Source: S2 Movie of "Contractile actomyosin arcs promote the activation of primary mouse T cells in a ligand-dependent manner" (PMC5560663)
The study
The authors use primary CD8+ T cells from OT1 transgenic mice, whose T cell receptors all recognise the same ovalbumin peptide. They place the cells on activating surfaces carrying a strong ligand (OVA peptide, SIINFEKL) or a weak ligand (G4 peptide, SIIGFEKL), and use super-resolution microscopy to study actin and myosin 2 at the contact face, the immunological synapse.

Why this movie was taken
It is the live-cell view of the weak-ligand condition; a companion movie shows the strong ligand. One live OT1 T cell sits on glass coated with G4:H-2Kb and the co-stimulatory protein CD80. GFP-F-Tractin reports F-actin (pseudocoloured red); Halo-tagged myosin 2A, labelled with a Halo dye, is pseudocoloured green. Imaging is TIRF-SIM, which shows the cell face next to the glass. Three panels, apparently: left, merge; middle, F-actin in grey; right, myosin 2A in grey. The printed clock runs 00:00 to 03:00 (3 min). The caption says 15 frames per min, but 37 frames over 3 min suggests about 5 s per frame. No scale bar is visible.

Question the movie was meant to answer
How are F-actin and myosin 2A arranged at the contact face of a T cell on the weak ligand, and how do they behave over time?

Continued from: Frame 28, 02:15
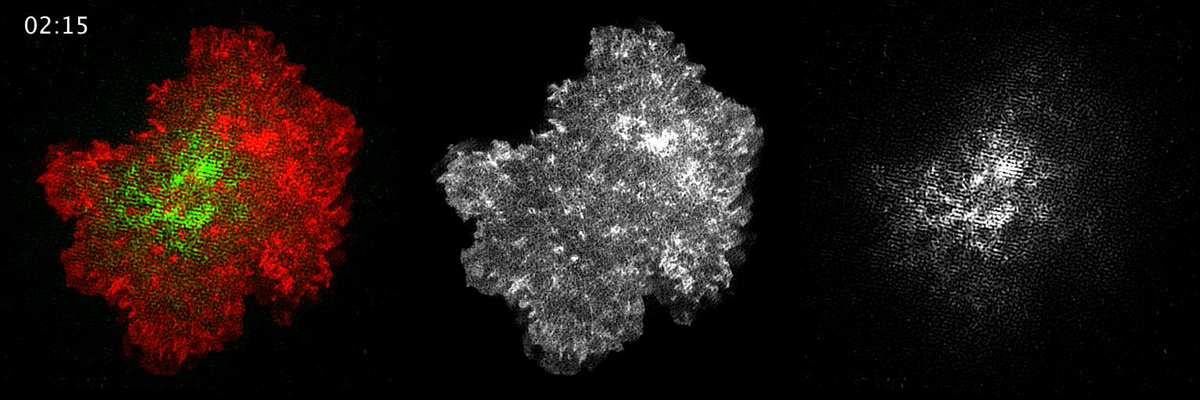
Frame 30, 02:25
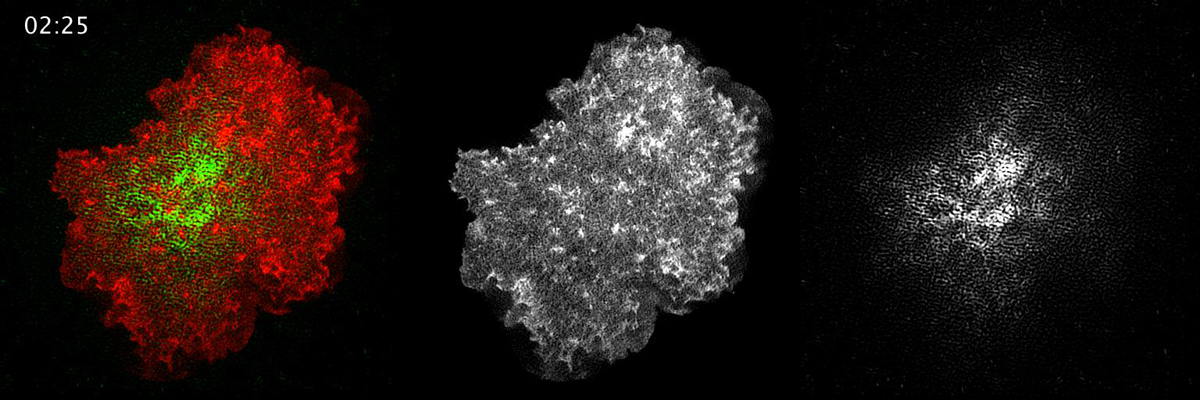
The cell now launches a new protrusion from its upper-right shoulder while the left lobe draws in. The shoulder's actin-dense edge gives way to a thin sheet by 02:20. By 02:25 this sheet has a broad, rounded front, with dense, spiky F-actin behind it. Fast branched-actin assembly is probably pushing out the membrane while older ridges stay at the base. The bottom lobe widens as a smooth sheet at 02:20; by 02:25 its actin-dense front is ragged, with a faint sheet still reaching beyond the tip. Its inner flank keeps filling the lower-right cleft, so the contact becomes less deeply lobed.

Inside, the broken band loosens within five seconds: the right-flank patch scatters, and the patch above and right of centre splits into smaller foci close to where it formed. Inward creep on that side recovers at the same time. The band was therefore a passing accumulation rather than a developing arc. A small focus nearer the centre stays put, where the meshwork hardly flows. A ring is faintly recognisable again at its usual site between the left and upper lobes. Myosin 2A keeps its linked clumps and is not visibly recruited to the new sheet or the retracting left lobe.

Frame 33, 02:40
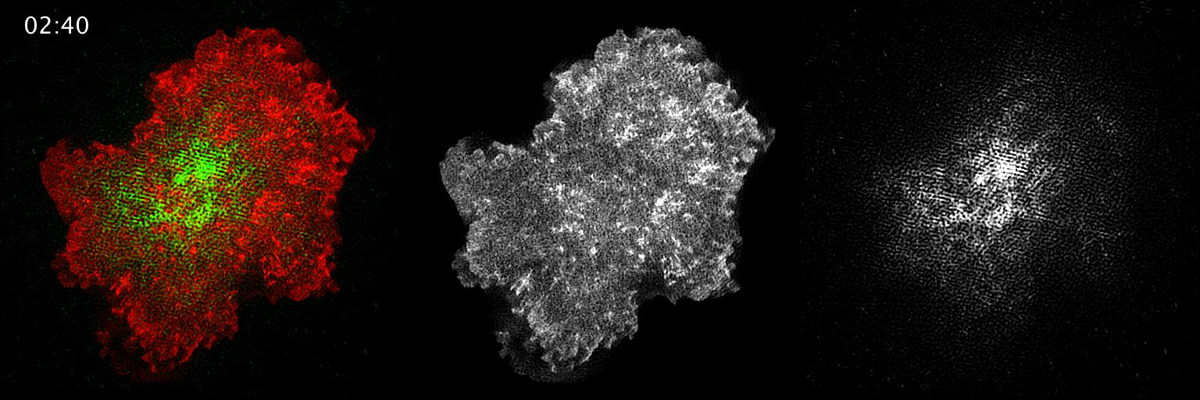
The cell gives up its upper-right sheet and spreads its left lobe again. The shoulder's thin sheet breaks into faint remnants by 02:30 and is mostly gone by 02:35, leaving an actin-dense, spiky base that partly fills in by 02:40. Over the same steps the left lobe advances as a rounded sheet, probably through branched-actin assembly. The bottom lobe splits its behaviour: its F-actin-rich part narrows and its inner flank withdraws, reopening the lower-right cleft, while a broad, very actin-poor sheet stays spread around its tip and outer flank to 02:40. Membrane therefore remains close to the glass after most of the actin there has gone, so retreat of the dense network and loss of contact are separate steps here.

Inside, the F-actin patch above the centre weakens where it is, while others build near the right flank and right of centre. The meshwork on that side keeps creeping inward, so the new patches could combine local assembly with slow transport.

Myosin 2A's upper clump looks more compact again as the lower one spreads into looser puncta. Faint curved traces of myosin appear in the right half at 02:35 and 02:40, but they are too weak, against the reconstruction striping, to count as contractile arcs.

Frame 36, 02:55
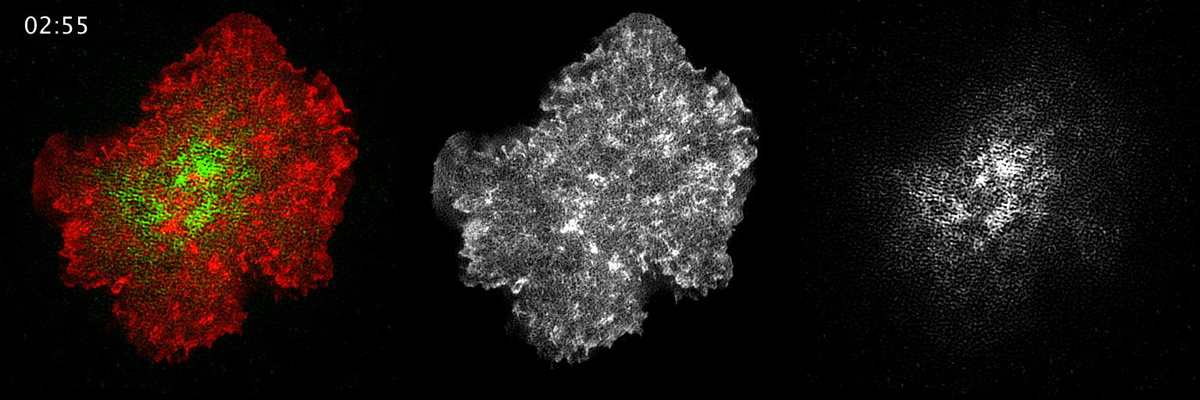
The cell now pushes its upper lobe outward into a rounded tip while its left lobe keeps spreading, so protrusion still shifts from place to place. The upper tip rises by 02:50 and extends further by 02:55, already filled with F-actin. The left lobe's thin sheet advances ahead of short actin ridges. Branched-actin assembly probably drives both. By contrast, thin sheets on either side of the upper lobe stand out at 02:45 but mostly disappear by 02:50, leaving spikes, and the bottom lobe loses its faint tip sheet, ending with a compact, actin-filled edge.

Inside, the patch right of centre loosens into strands and foci, while a compact F-actin patch forms near the centre by 02:50 and stays put. It sits at the edge of the gap between the linked myosin 2A clumps, so contraction could help gather it, but local assembly is equally plausible. Myosin does not follow either protrusion, and the faint curved traces never strengthen into arcs.

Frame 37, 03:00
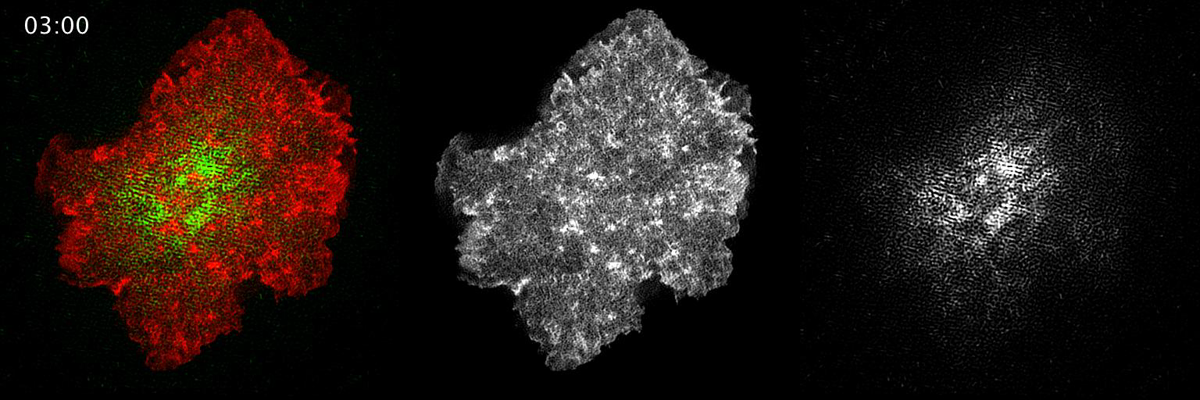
The cell ends the movie as it began, still exchanging one protrusion for another. The left lobe's rounded sheet shrinks within five seconds to a smaller, more ragged margin, while the upper-right shoulder pushes thin, actin-poor sheets out beyond a base of bright, short bars. Branched-actin assembly probably drives those sheets. Just below, the right flank's edge fills with F-actin, and the upper lobe keeps its tip.

Inside, the compact patch near the centre and several neighbouring foci hold their positions while changing shape, which fits the near absence of flow there; nearer the edge the meshwork is still creeping inward. A small actin ring is clear again at exactly the site it occupied at 00:00, which points to an anchored structure or a fixed feature under the cell rather than chance.

Myosin 2A remains in linked central clumps, away from the active edges. Across these three minutes, this cell on weak ligand keeps protruding, with slow inward creep of its actin, without forming a lasting actin-myosin arc ring or a cleared centre. Whether weak signalling causes this needs the strong-ligand comparison.

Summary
A T cell spreads by assembling branched actin at its edge. In well-organised synapses described elsewhere, formin-made arcs lie inside that edge, and myosin 2A contracts them as they flow inward. This cell, on weak ligand and CD80, was already spread at 00:00 and kept remodelling for three minutes without visibly building that architecture. Its lobes protruded and withdrew out of phase, while total contact area changed by less than a tenth. A lower-right sheet broadened to about 01:20 and was mostly gone by 01:35. An upper-right sheet formed by 02:25 and was mostly gone by 02:35. A broad, actin-poor sheet lingered around the bottom lobe until about 02:50. Branched-actin assembly probably drove these sheets, and poor adhesion may have let them fail, although TIRF cannot separate disassembly from lifting.

The outer meshwork crept inward throughout, at about 4% of the cell's width per minute, and hardly moved at the centre. Interior F-actin patches formed and dispersed largely in place on top of this creep. Around 02:10 the creep slowed on the right as a broken actin band built up there, then recovered as the band loosened. Myosin 2A stayed central and away from the active edges. Its lower clump faded until about 01:50, then brightened again as myosin merged into a broader, patchy cluster.

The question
The movie answers this for one cell. F-actin forms a patchy meshwork with foci, short ridges and a ragged, lobed edge, and is as dense at the centre as elsewhere. Myosin 2A occupies an interior cluster that redistributes over tens of seconds, whereas the edge changes within 5–10 seconds and individual actin foci last from a few seconds to about 45. I see no continuous actin-myosin arc ring and no cleared centre. Slow inward flow is nevertheless present in every interval.

In the strong-ligand companion, a smooth radial actin rim surrounds arcs, myosin fills a broad inner zone, actin thins toward the centre, and outer actin flows inward about three times faster relative to cell width. The difference fits weaker signalling, but one cell per condition cannot prove it. Reconstruction striping hides fine myosin alignment.

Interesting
1. A tiny actin ring near the junction of the left and upper lobes is present at 00:00 and recurs to 03:00 at exactly the same spot, though it blurs or vanishes for stretches, most clearly around 01:45–02:00. It could mark a membrane invagination, a podosome-like structure, or actin wrapping a particle fixed to the glass. I am sure of the site, unsure of its identity. Imaging the bare glass there, plus membrane, clathrin and vinculin markers, would test this.

2. The lower-right cleft narrows and reopens but remains at nearly the same place from 00:00 to 03:00. Local ligand or adhesion may be poor there, or the cortex may resist spreading. The persistence is clear; the cause is a guess. Labelled ligand, integrin imaging and interference reflection microscopy could separate these.

3. The actin foci build up largely without matching myosin accumulation. In other T cells, WASP and Arp2/3 make such foci at receptor microclusters, without needing myosin (PMC4355629), so weak ligand may still trigger this early response while failing to organise arcs. That is a guess: no receptor is labelled here. Imaging receptor clusters, and inhibiting Arp2/3 or myosin acutely, would test it.

